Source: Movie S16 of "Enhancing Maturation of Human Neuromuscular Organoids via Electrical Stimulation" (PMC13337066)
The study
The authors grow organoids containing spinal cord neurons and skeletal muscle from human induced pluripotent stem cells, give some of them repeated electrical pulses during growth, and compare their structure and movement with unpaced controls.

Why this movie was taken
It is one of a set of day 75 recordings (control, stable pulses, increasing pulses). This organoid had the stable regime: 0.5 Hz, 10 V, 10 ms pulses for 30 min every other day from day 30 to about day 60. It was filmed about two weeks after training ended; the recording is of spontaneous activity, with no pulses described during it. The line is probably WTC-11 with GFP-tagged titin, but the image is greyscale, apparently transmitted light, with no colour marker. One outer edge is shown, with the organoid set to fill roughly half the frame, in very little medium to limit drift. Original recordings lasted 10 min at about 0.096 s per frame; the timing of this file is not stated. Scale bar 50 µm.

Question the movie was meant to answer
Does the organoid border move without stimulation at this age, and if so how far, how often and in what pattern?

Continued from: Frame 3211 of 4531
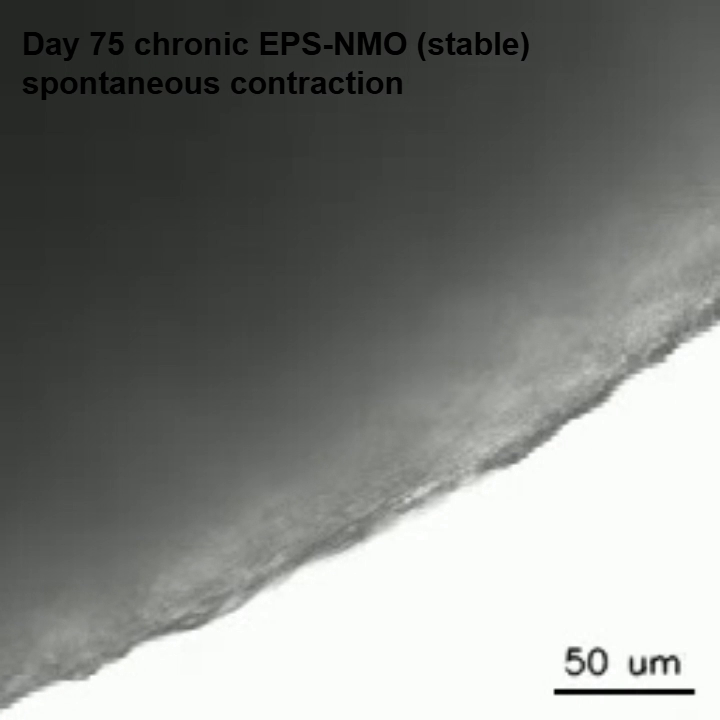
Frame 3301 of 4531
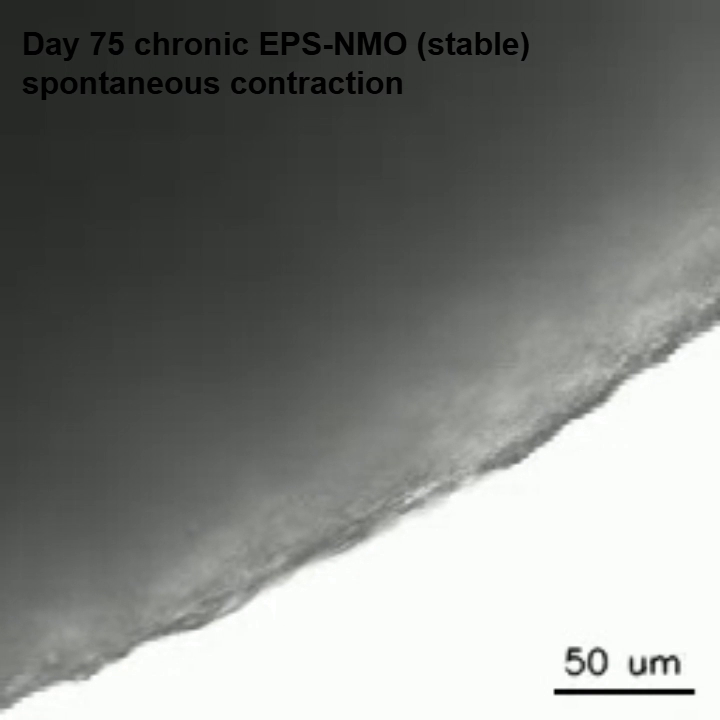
The organoid contracts again here, in a weaker and more uneven train. Within about 1.5 s of the start, at the original rate, the lower rim swings outward by 1.5-2.4 µm and shifts up to about 2 µm along the border toward the upper end. The upper rim moves outward by only about 0.8 µm. Over the next 1.5 s it all swings back, the lower rim by 2-3.4 µm, ending slightly inside its starting line. A second pull of about 1 µm at the lower rim follows some 4 s later and is released within a second.

Fibres shortening roughly along the rim could draw the lower end toward the upper one and bulge it outward, then let elastic tissue pull it back. The graded pattern, largest at the lower end, resembles frame 131. Part of the swing could be the organoid rocking on contractions elsewhere, but a passive slide would not return and then repeat.

The border ends about half a micrometre ahead of where it began, no more than drift would carry it. The onset comes about 86 s after the train that began just after frame 2311, which itself began some 92 s after the one before. Similar gaps hint that the organoid generates trains at intervals of about a minute and a half, but three trains are too few to call a rhythm, and nothing here shows whether neurons set it.

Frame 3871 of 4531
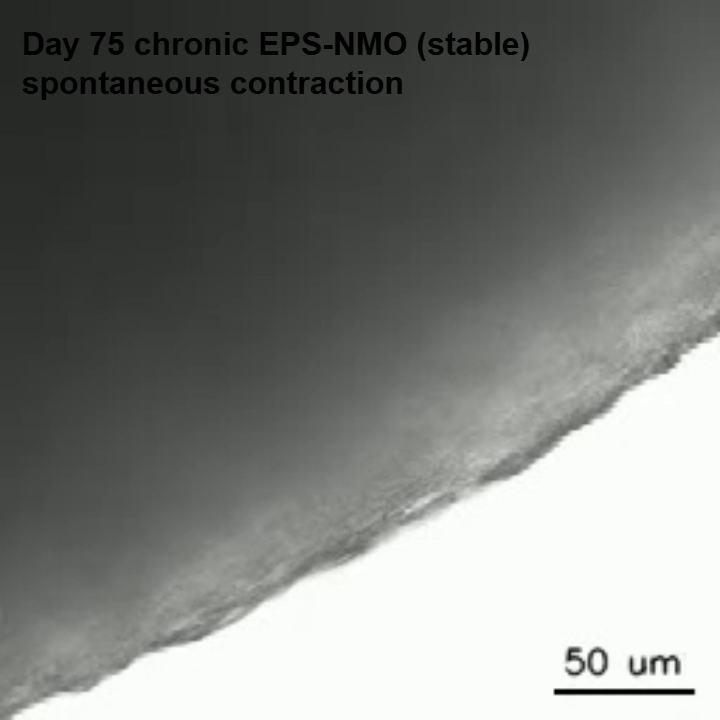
The organoid finishes its latest train and then rests. In the first few seconds the border dips inward once more, by about 0.7 µm, and recovers within about 2 s at the original rate, a last weak tightening like those before frame 3301. After that no pull and release is seen for about 50 s, even at moments under a second apart.

The slow passive drift continues. The border moves about 3.4 µm outward and 2 µm along its own edge toward the lower end, near 0.06-0.07 µm/s outward, slower than the roughly 0.09 µm/s before frame 2991. The middle notch, upper rim and lower scallops travel together, so muscle shortening near the edge is not driving the shift. Continued slowing fits tissue coming to rest against viscous drag.

By the end, the small lobe below the notch and the irregularities along the upper rim stand out more, and narrow bright slits beneath the outline are clearer. Slow rolling into another depth probably explains this, since the margin itself does not bend. The long quiet after the train suggests that the tissue's contractions come in clusters followed by rest, rather than at a steady beat.

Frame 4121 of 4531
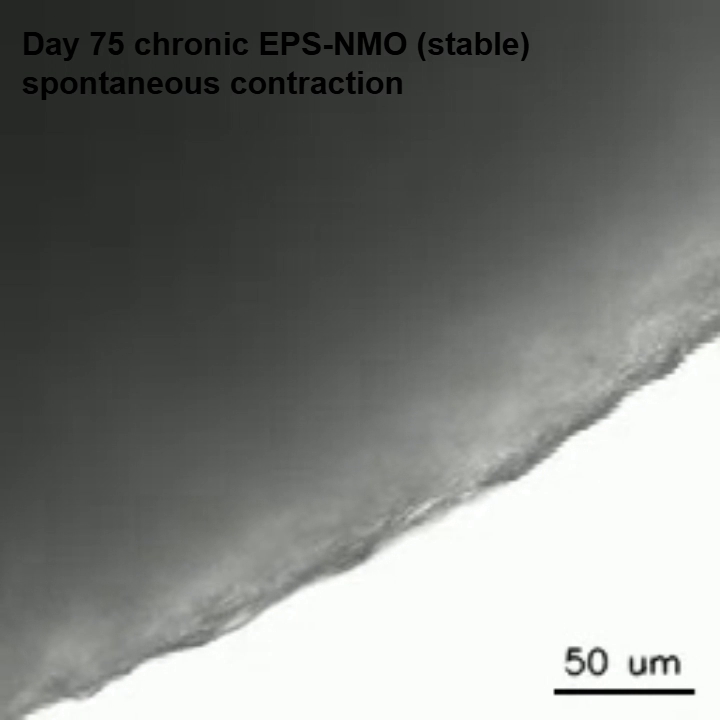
The organoid contracts sharply at the end of this interval, after more than 20 s of quiet drift of about 1.3 µm at the original rate. About a second before the interval ends, the whole visible border is pulled inward within 0.8 s, by 3-3.5 µm at the lower rim and about 1.5-2 µm at the upper. Within the next 0.8 s it springs back and overshoots, so that the lower and middle rim end about 1-1.5 µm beyond the starting line and the upper rim close to it. The small lobe below the notch is left rounded outward.

Pull and recoil at this speed fit fibres shortening together and releasing while elastic tissue drives the margin back; settling cannot reverse in this way. The pull is graded, strongest at the lower end, so the tissue deforms or turns as well as moving. The overshoot may be elastic rebound, or a second set of fibres squeezing tissue into the lower lobe.

This is the strongest single pull since the one before frame 1391, and it releases faster. Its onset comes about 86 s after the train that followed frame 3211, close to the two earlier gaps of 92 and 86 s. A repeating trigger, in a spinal network or in the muscle itself, becomes more plausible, although four trains still cannot establish a rhythm.

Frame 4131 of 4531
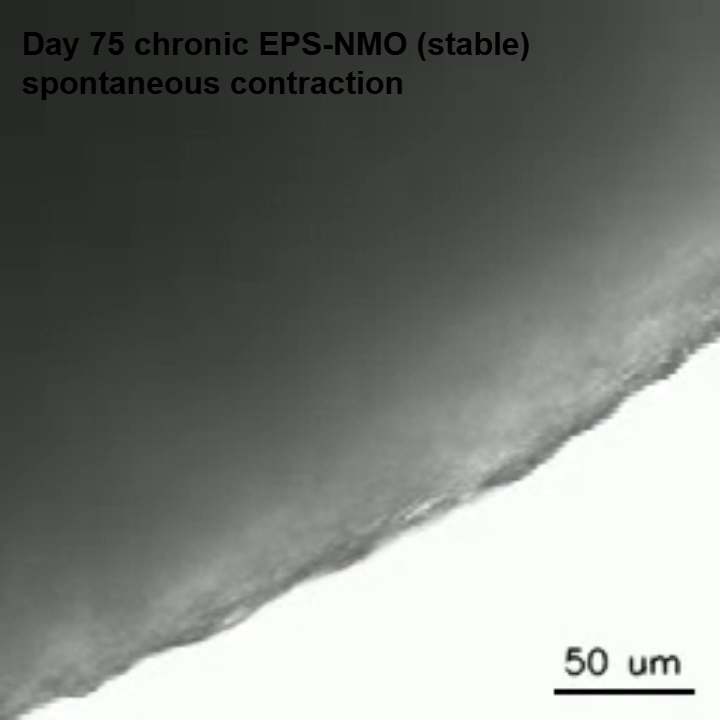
The organoid's lower rim draws back after overshooting at frame 4121. Within about a second at the original rate, the lobe below the notch and the neighbouring scallops shift inward by roughly 1-1.5 µm, opposite to the outward drift, while the uppermost rim moves outward by about half a micrometre. The two ends move in opposite senses, so the tissue bends or turns instead of sliding back as a whole.

This brings the border close to where it stood before the sharp pull that ended just before frame 4121. Elastic tissue settling after the recoil would do this, as would fibres that had squeezed tissue into the lobe letting go. A fresh, weaker shortening beneath the lower rim would look similar, because the tension itself cannot be seen.

The pull, overshoot and return have taken only about 2 s, nearer the speed of brief muscle shortening than the slower episode after frame 2311. The change is too small to say whether the train is continuing, and it does not identify a neural trigger.

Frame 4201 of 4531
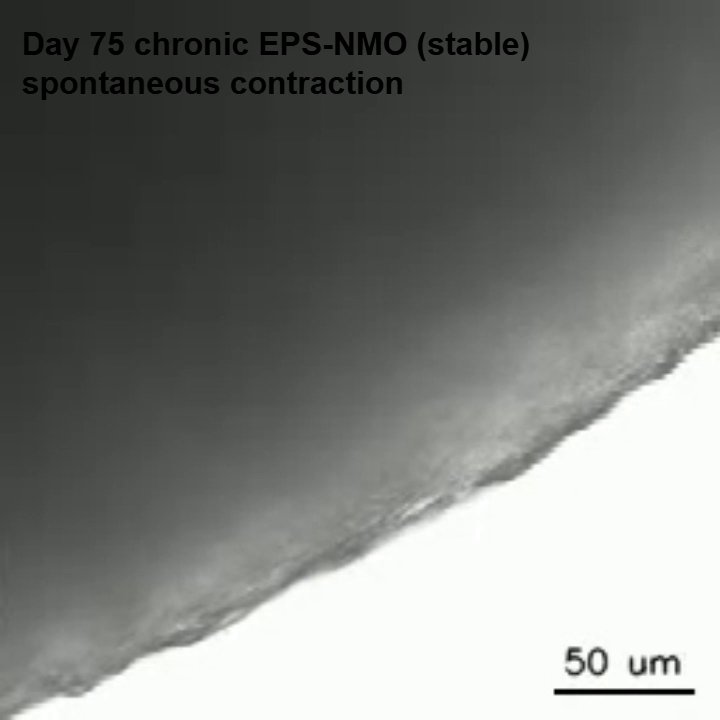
The organoid keeps contracting weakly over these 7 s at the original rate. Soon after frame 4131 the whole border is pulled inward by about 1 µm and released within a second, then dips again by less than half a micrometre, rests for about 3 s, and is drawn in by about half a micrometre once more as the interval ends. The notch, lower rim and upper rim take part together, so each pull probably comes from fibres deeper in the organoid and not from one patch of the edge.

These small pulls follow the sharp one before frame 4121, so that contraction began a train that weakens as it continues, as the train around frame 1391 did. Falling nerve drive, fewer fibres taking part or fatigue could each weaken it. The margin recovers each time, which fits elastic tissue returning as fibres let go.

The smallest dips are only a few times the measurement error and could include slight rocking of the organoid. The border finishes about 1 µm inside its position at the start because it is caught during a pull, not because the tissue has shortened for good.

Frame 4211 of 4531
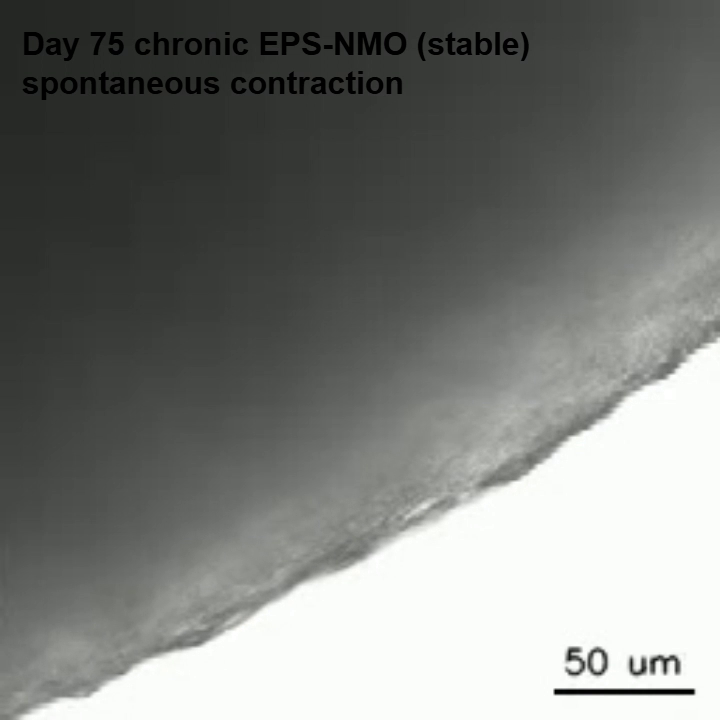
The organoid releases the small pull that ended the previous interval. Within about a second at the original rate, the border moves outward by roughly 1.2 µm at the lower rim, grading to about half a micrometre toward the upper rim, and it also slides by up to 1 µm along its own edge. Slow drift would add less than 0.1 µm. The movement then stops, with the margin about where drift alone would have carried it.

This is what elastic tissue should do as fibres let go, so the shift reads better as relaxation after the dip at frame 4201 than as a new contraction. The lower rim again moves more than the upper, as at frame 131 and frame 4121, so the more active or more freely moving tissue seems to lie toward that end. A slight rotation of the organoid as deeper muscle relaxes would give the same grading, and the trigger remains unknown.

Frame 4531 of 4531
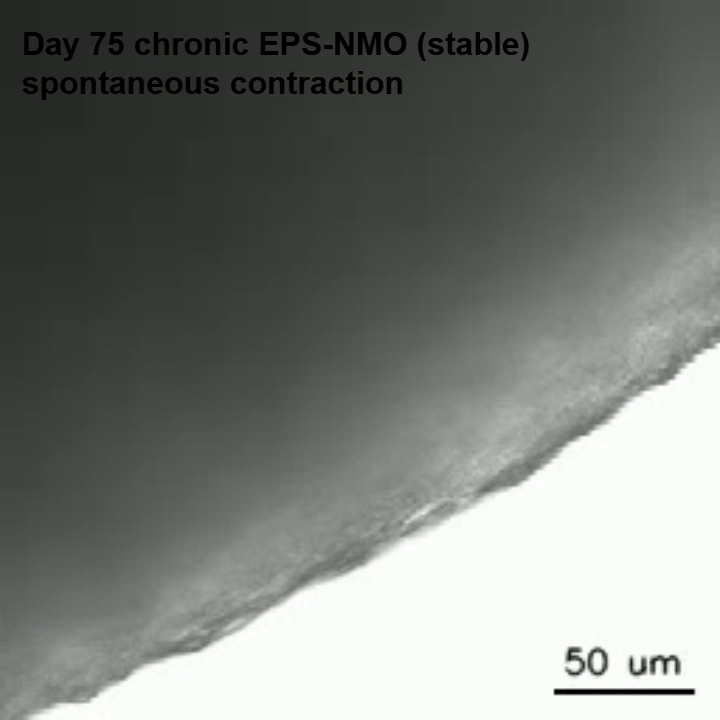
The organoid contracts weakly twice more and then ends the movie at rest. About 5-6 s into the interval at the original rate, the whole border is pulled in by 0.5-1 µm and released within a second; a second dip of about half a micrometre follows about 1.5 s later and also recovers. They come some 16 s after the sharp pull before frame 4121, so they are probably the last of that train. For the remaining 23 s or so nothing reverses the drift.

The border creeps outward by about 1.8 µm over the interval, near 0.06 µm/s, with the upper rim, middle lobe and lower scallops advancing by similar amounts. No shortening is left behind, as expected if the fibres have relaxed and the organoid is still settling.

Drift moves this border much further in total than any contraction, but the contractions stand out because they are fast, reverse and recover. The clear trains began near frames 1357, 2317, 3217 and 4109, with long rests between, a weak isolated pull near frame 2700 and an uneven jump near frame 125. The gaps between the four trains, about 86-92 s, suggest a slow repeating trigger, but nothing here shows whether neurons or muscle provide it.

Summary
In this organoid, muscle shortening should pull the border inward or deform it, and elastic tissue should restore it. Motor neurons may trigger this, but immature fibres can also twitch alone. At 0.096 s per frame, the 4,531 frames span about 7.2 min. If they represent the full 10 min, times lengthen by about 40% and speeds fall by about a quarter.

The border mainly drifted outward, by roughly 45 µm, slowing from about 0.3 to 0.06 µm/s, probably as the tissue settled or slid. Four trains of contraction interrupted it, starting near frames 1357, 2317, 3217 and 4109 (about 2.2, 3.7, 5.1 and 6.6 min). In three, the whole visible edge was pulled inward by up to 3-4 µm and recovered; the third train mainly swung the lower rim outward and back by 2-3 µm. Each continued with smaller pulls for about 10-20 s. A jump near frame 125 was uneven and partly recovered, and one weak pull of about 1 µm came near frame 2700. Between these the edge showed no pull and release.

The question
Largely answered. The border moves without described stimulation: most of its travel is drift, but it also contracts by itself, by about 1-4 µm. Frames 1353-1561, 2313-2433, 3217-3329 and 4105-4297 show the trains.

The pattern is of short trains separated by rest. Successive trains began about 92, 86 and 86 s apart, and the earlier jump preceded the first by about 118 s. Three similar gaps suggest a slow repeating trigger but do not prove a rhythm. Within the first train the pulls recur at least every 1.5 s or so; views 0.8 s apart cannot give their true rate, and single fast twitches could be missed. The paper's unpaced control movie of the same age shows three episodes with larger pulls, up to about 7-9 µm, and a similar decelerating outward drift, so neither drift nor spontaneous activity is peculiar to paced tissue. One organoid per condition cannot show what stable pacing changed, and this movie does not show whether neurons triggered any event.

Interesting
The similar gaps between trains could come from a spinal network that fires, tires and recovers, or from muscle that slowly regains excitability. Confidence is low to moderate. In related human neuromuscular cultures, curare stopped muscle contraction and calcium activity while neurons kept firing, yet in cultures made from spinal muscular atrophy cells spontaneous muscle activity persisted despite curare [PMC10730704], so both sources are credible. Longer recordings with calcium imaging of neurons and muscle, before and after curare, would separate them; blocking myosin would separate contraction from slipping.

The first pull spans the whole visible edge, but many later movements are larger at the lower rim, and a lobe in the middle bulged while the ends were held in. Muscle may be unevenly distributed or innervated, or the lower end may simply be freer to move. Confidence is low to moderate. Tracking every frame with a titin or calcium signal would locate the active fibres.

Trains differ in form: the one after frame 2317 held the edge in for several seconds, while the pull at frame 4109 was released within a second. Sustained against brief firing, slow calcium reuptake or viscous tissue could explain this. Confidence is low. Simultaneous calcium and motion recording, then single and repeated pulses, would test it.

By frames 2991 and 3871, narrow bright slits lie beneath the middle and lower outline, and are not evident in frame 1. A thin surface layer may be lifting from deeper tissue, but rolling into another depth is likelier. Confidence is low. Repeated optical sections with membrane and titin labels would show whether a gap opens.

